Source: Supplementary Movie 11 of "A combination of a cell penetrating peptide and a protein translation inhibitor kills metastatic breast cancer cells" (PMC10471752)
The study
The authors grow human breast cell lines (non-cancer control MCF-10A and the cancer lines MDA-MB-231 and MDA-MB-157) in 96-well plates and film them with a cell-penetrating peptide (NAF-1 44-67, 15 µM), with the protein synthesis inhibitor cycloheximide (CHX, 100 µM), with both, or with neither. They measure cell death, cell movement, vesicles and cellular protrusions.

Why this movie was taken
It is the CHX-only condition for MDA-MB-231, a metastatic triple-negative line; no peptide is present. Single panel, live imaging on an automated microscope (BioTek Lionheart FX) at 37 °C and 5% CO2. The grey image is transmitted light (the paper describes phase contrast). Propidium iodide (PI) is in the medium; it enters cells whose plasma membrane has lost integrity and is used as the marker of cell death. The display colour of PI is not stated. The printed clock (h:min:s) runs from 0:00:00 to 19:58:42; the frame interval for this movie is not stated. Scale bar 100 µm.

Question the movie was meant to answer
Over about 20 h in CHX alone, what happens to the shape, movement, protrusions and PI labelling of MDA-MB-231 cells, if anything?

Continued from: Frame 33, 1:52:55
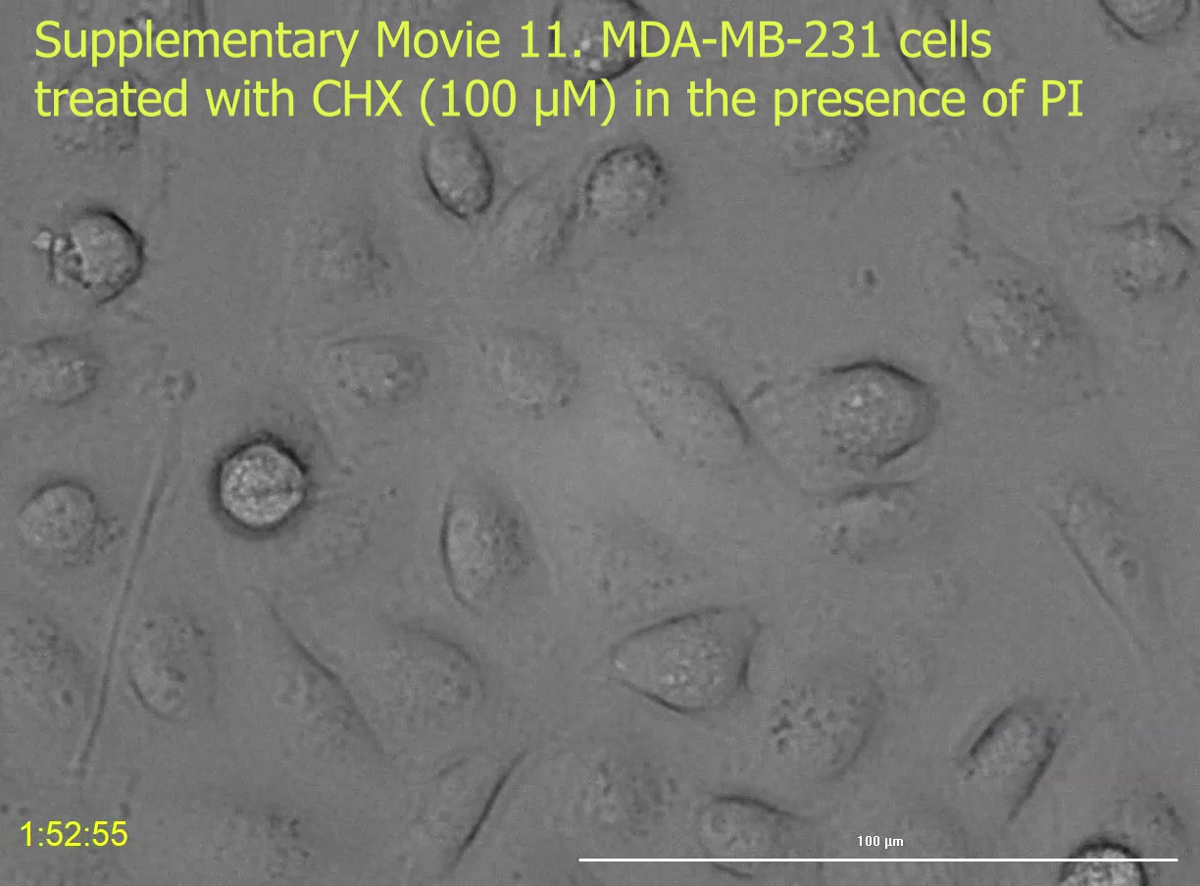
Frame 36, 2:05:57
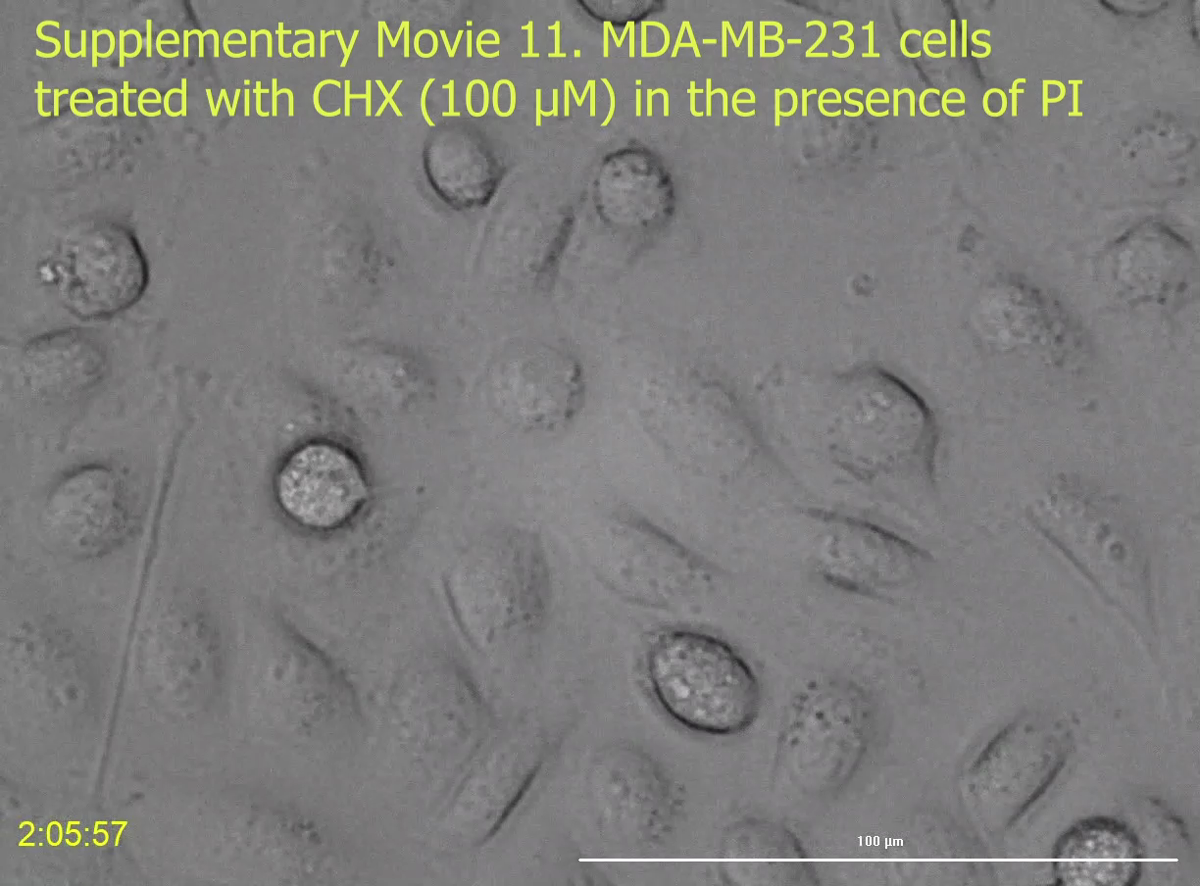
These cells are still trading spreading for contraction at about two hours, so CHX has not visibly stalled the adhesion and actomyosin cycle. The teardrop cell near the bottom centre keeps its pointed end until 2:01, then draws it in and becomes a smooth, compact oval by 2:05, completing the retraction already under way. Its smooth, PI-negative state fits loss of adhesion or possible mitotic entry better than membrane failure. A barely visible thin cell just above it gathers into a spindle by 1:57, whereas the compact cell to its left flattens mostly between 1:57 and 2:01. The flat upper-right cell has withdrawn its long process, leaving a small remnant.

The round cell reverses and moves about 11 µm back toward its right-hand neighbours, mostly between 1:57 and 2:01, then pauses. It leaves the dark line behind, still undivided, so that line was not a cleavage plane. A thin cell emerges behind it; the line may have been that neighbour's edge. A fine thread joins a small notch on its leading side, possibly a tether pulling it.

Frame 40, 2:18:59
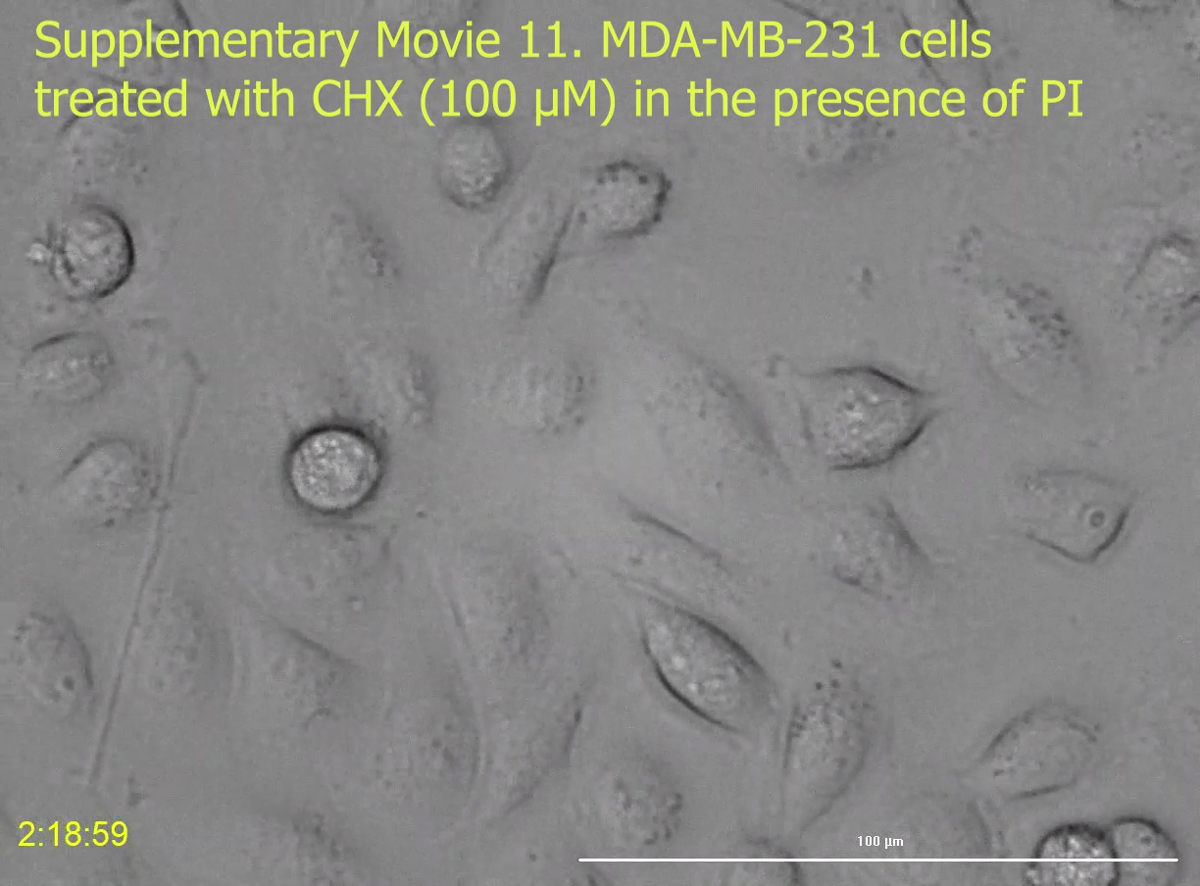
At just over two hours in CHX, these cells can still rebuild a polarised shape as well as collapse one. The cell near the bottom centre, compact and oval at 2:05, is tapered by 2:10 and a two-pointed spindle by 2:18. Regaining adhesion and polarity so quickly argues against the mitotic entry I suggested.

Its neighbours contract instead. The long-tailed cell at right withdraws its lower process by roughly 15–20 µm before 2:10, then holds a short, angular form, consistent with tip release and rapid recoil. The large right-hand cell gathers into a pointed body, mostly between 2:10 and 2:14. At the lower-right corner, a second rounded body stands beside the compact cell by 2:18; a flat neighbour was already there, so it probably rounded up rather than being born by division.

The smooth round cell loses its notch and makes little further headway, which fits loss of a tether but does not prove one was pulling. The upper-left cell tightens after 2:10, leaving its vesicle-like cluster protruding. No PI-positive nucleus is evident.

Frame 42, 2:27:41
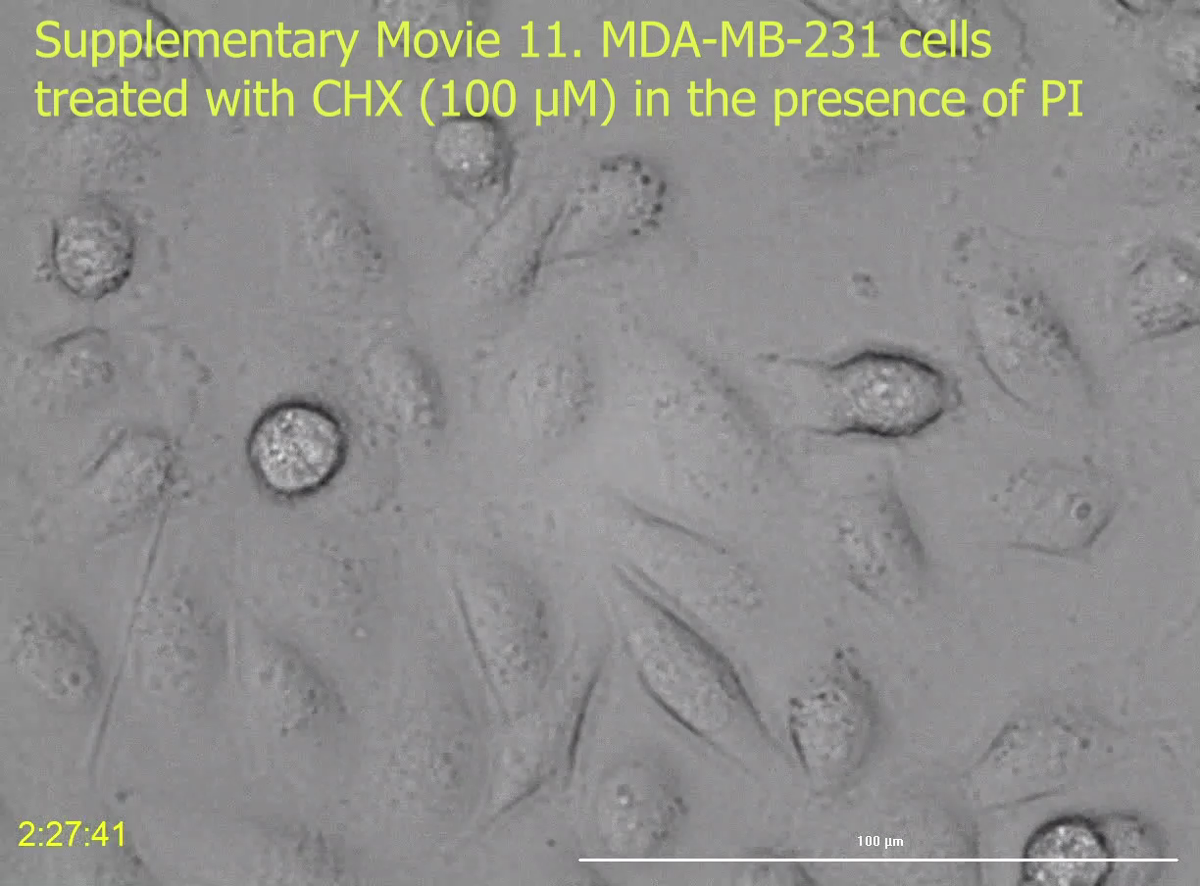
These cells still polarise and move at almost two and a half hours in CHX. The large right-hand cell retracts its pointed end to become compact by 2:23, then by 2:27 has a blunt, faintly ruffled end facing right and two thin tails behind. Its body shifts about 5 µm that way, fitting actin-driven advance with persistent rear adhesions. The spindle near the bottom centre lengthens and thins as it spreads, while the vesicle-rich cell to its right holds its tapered lower end until 2:23, then draws it in.

The round cell turns again, moving about 6 µm away from its right-hand neighbours. Since 1:09 it has covered more than 40 µm of path but ended only about 6 µm from where it began, which fits a loosely held cell tugged to and fro better than directed crawling. A dark line crosses it at 2:23 but fades by 2:27 without furrowing, so again it is more likely an overlying or underlying fibre than a cleavage plane.

At the lower-right corner, the second rounded body has flattened since 2:23, supporting transient rounding of a neighbour. The upper-left cell has lost its vesicle-like cluster, more consistent with reversible blebbing than progressive vacuolation. No PI-positive nucleus is evident.

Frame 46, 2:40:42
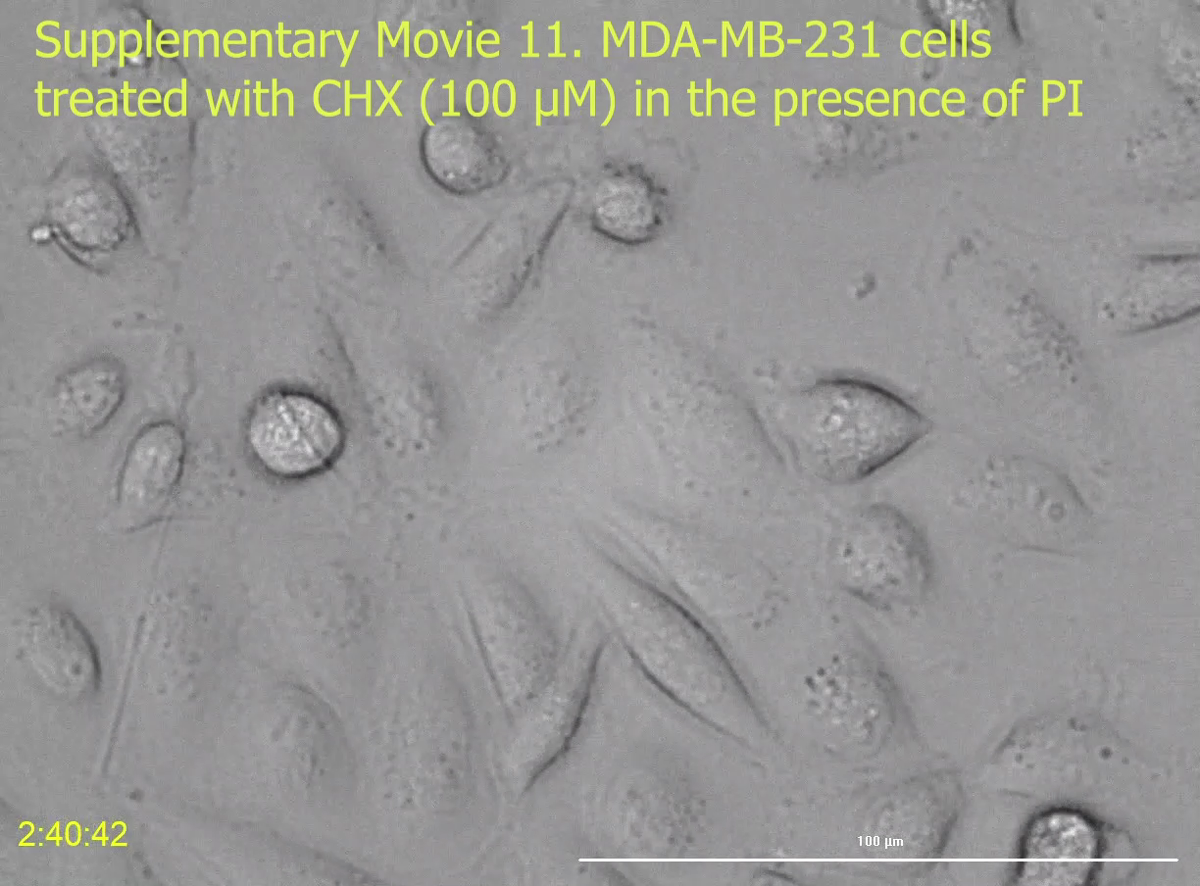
The MDA-MB-231 cells can still reverse their polarity after two hours and forty minutes in CHX. The large right-hand cell loses its two tails by 2:32, and by 2:36 its blunt end has narrowed to a point while the opposite side broadens. Its body then shifts back by about 5 µm, so the advance I described was short-lived. New edge extension at the old rear, with contraction at the old front, would explain the reversal.

Elsewhere contraction is common but not universal. The vesicle-rich cell at top centre gathers into a knobby ball, and two flat cells left of the round one draw into ovals. The vesicle-rich cell at lower right instead spreads out, and the right-edge cell goes from compact to elongated between 2:32 and 2:36. The upper-left cell briefly shows a curved process, later lost, and carries a small bright bleb-like knob.

The round cell nearly stalls. A diagonal line is clear across it again from 2:36, without a furrow; a similarly angled neighbouring process favours a fibre. No PI-positive nucleus is evident.

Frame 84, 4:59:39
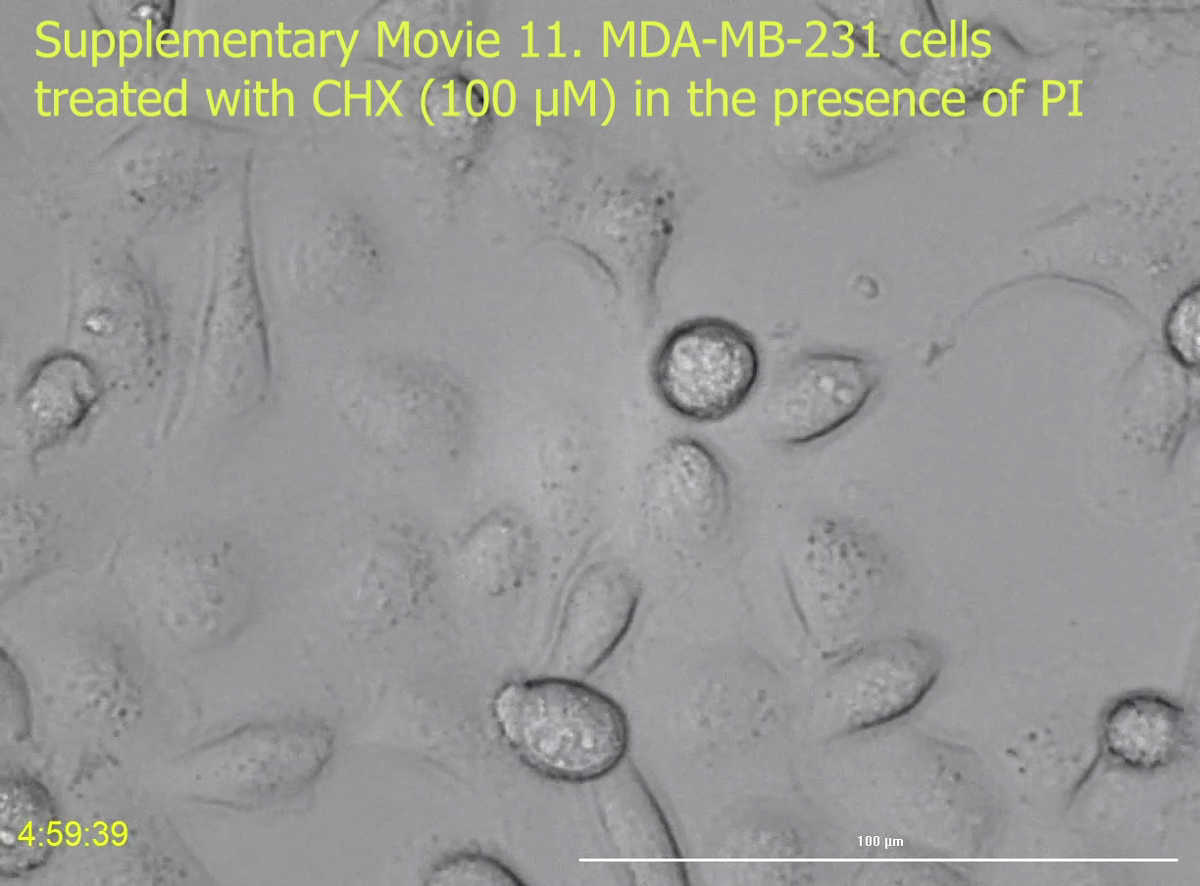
At five hours, existing adhesion and contractile proteins still support both long-lasting rounding and re-spreading. The large right-hand cell rounds by 2:58, keeps a short tail or knob on and off until about 4:12, and is then a smooth sphere about 17 µm across through 4:59, having shifted roughly 18 µm leftward. The bottom-centre spindle shortens to a teardrop by 3:28 and a sphere by 3:37, then becomes oval with an uneven edge. Cortical tension with reduced adhesion could explain both. Mitotic rounding is possible, but neither cell visibly divides.

The long-rounded cell, in contrast, narrows and flattens between about 3:28 and 3:50 and elongates into the upper-left spindle by 4:50, without dividing. At 2:53 its diagonal line continues beyond the sphere as the curved margin of a flattened neighbour, so the line was the edge of an overlapping cell rather than a furrow. Exit from mitosis without division is possible, but simple reattachment would look similar.

At lower right, a two-lobed body seen from 3:06 thins by 4:12 into a flat, vesicle-rich sheet without its lobes separating. It was therefore one constricted cell or two overlapping ones, not a completed division. It carries a PI speck about 1 µm wide at 3:50–4:03; because the body then spreads, surface or engulfed debris is likelier than membrane failure. No PI-positive nucleus is evident.

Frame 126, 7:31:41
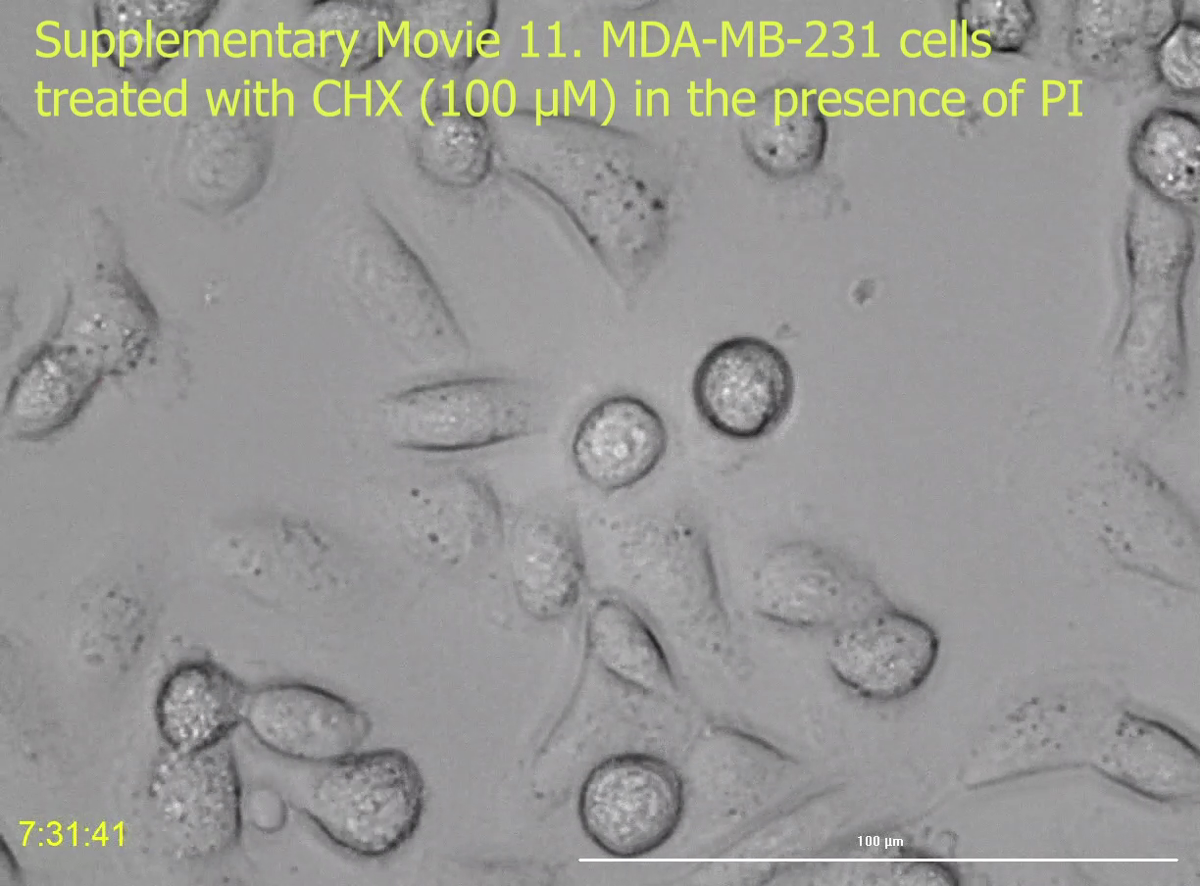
More cells now hold a compact, rounded form at seven and a half hours, although attached neighbours still spread. A gradual loss of short-lived adhesion or signalling proteins under CHX could tip this balance, but this movie alone cannot assign the cause. The large right-hand cell stays a sphere from 4:59 to 7:31, long for a normal mitosis, so weakened adhesion is likelier; at 7:01 it has a faint ruffled fringe. A neighbour rounds up against it by 6:39.

The bottom-centre cell stays mostly round while repeatedly putting out a ragged protrusion, then pulling it in by 7:31. It also travels about 35 µm after 6:13, so it remains mechanically active. The smaller ball beside it at 6:13 is probably a flat neighbour that rounded briefly. The vesicle-rich upper cell narrows by 5:47, spreads, narrows again at 7:05 and re-spreads, showing that adhesion remains reversible.

At lower left, compact cells cluster. The extra compact body at 7:31 is probably a flat cell that lay alongside at 7:18 and has contracted into the group, so division is not needed.

At the junction of the left pair, a ball about 6 µm wide with a PI-positive core of about 4 µm appears between 6:48 and 6:52, then shrinks to a faint speck after 7:05. Its sudden arrival and small size fit a dead-cell fragment landing on, or being engulfed by, living cells, which keep their shape. No whole nucleus of an attached cell is evidently PI-positive.

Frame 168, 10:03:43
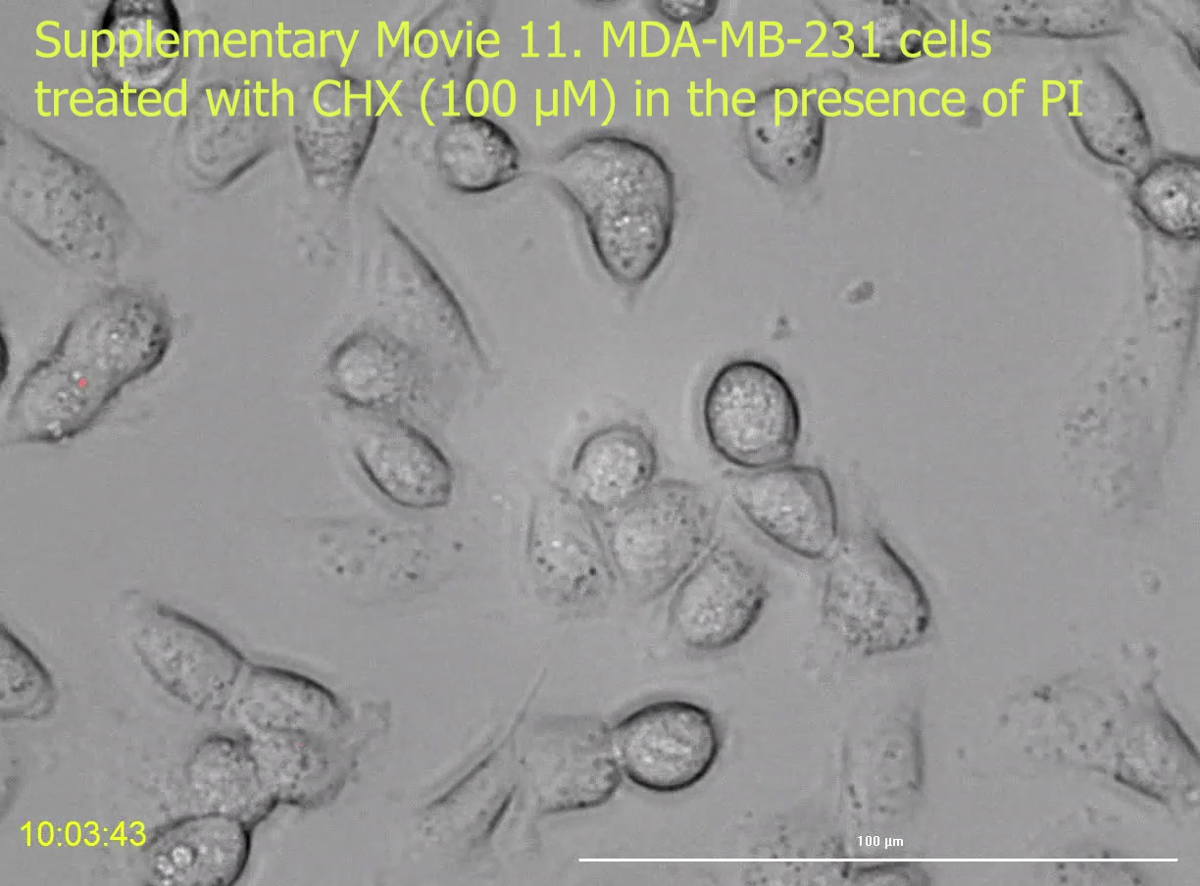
At ten hours in CHX, MDA-MB-231 cells still crawl, spread and contract, so rounding is often reversible even with new protein synthesis blocked. The smaller central ball flattens by 8:19, spreads by 8:45 and then appears to move left. The ball now near its place is a different cell, which became compact by 9:11. Around it, several cells meet in a loose cluster, probably through chance contacts and weak adhesion rather than proliferation, as no clear division is visible.

The large sphere turns oval near 8:58 and at 9:20 pushes out a thin sheet nearly as long as itself, gone again by 9:29. It can therefore still drive actin-based protrusion, which makes mitotic arrest less likely and points to poor anchorage. The triangular cell near the bottom stays joined from 8:45 by a long thin process to cells above, faint by 10:03, probably a retraction fibre or tether. In the vesicle-rich upper cell a boundary separates two lobes at 8:15–8:45, so it probably overlaps a neighbour; from 8:58 both share one outline, which contracts into a teardrop.

A PI speck is visible in the left pair through much of the interval from 8:19. Another rides in a lower-left cell from about 8:32 and stays as that cell flattens by 9:46. Specks inside spreading cells fit engulfed or surface-bound debris. No whole nucleus is evidently PI-positive, so widespread membrane failure has not begun.

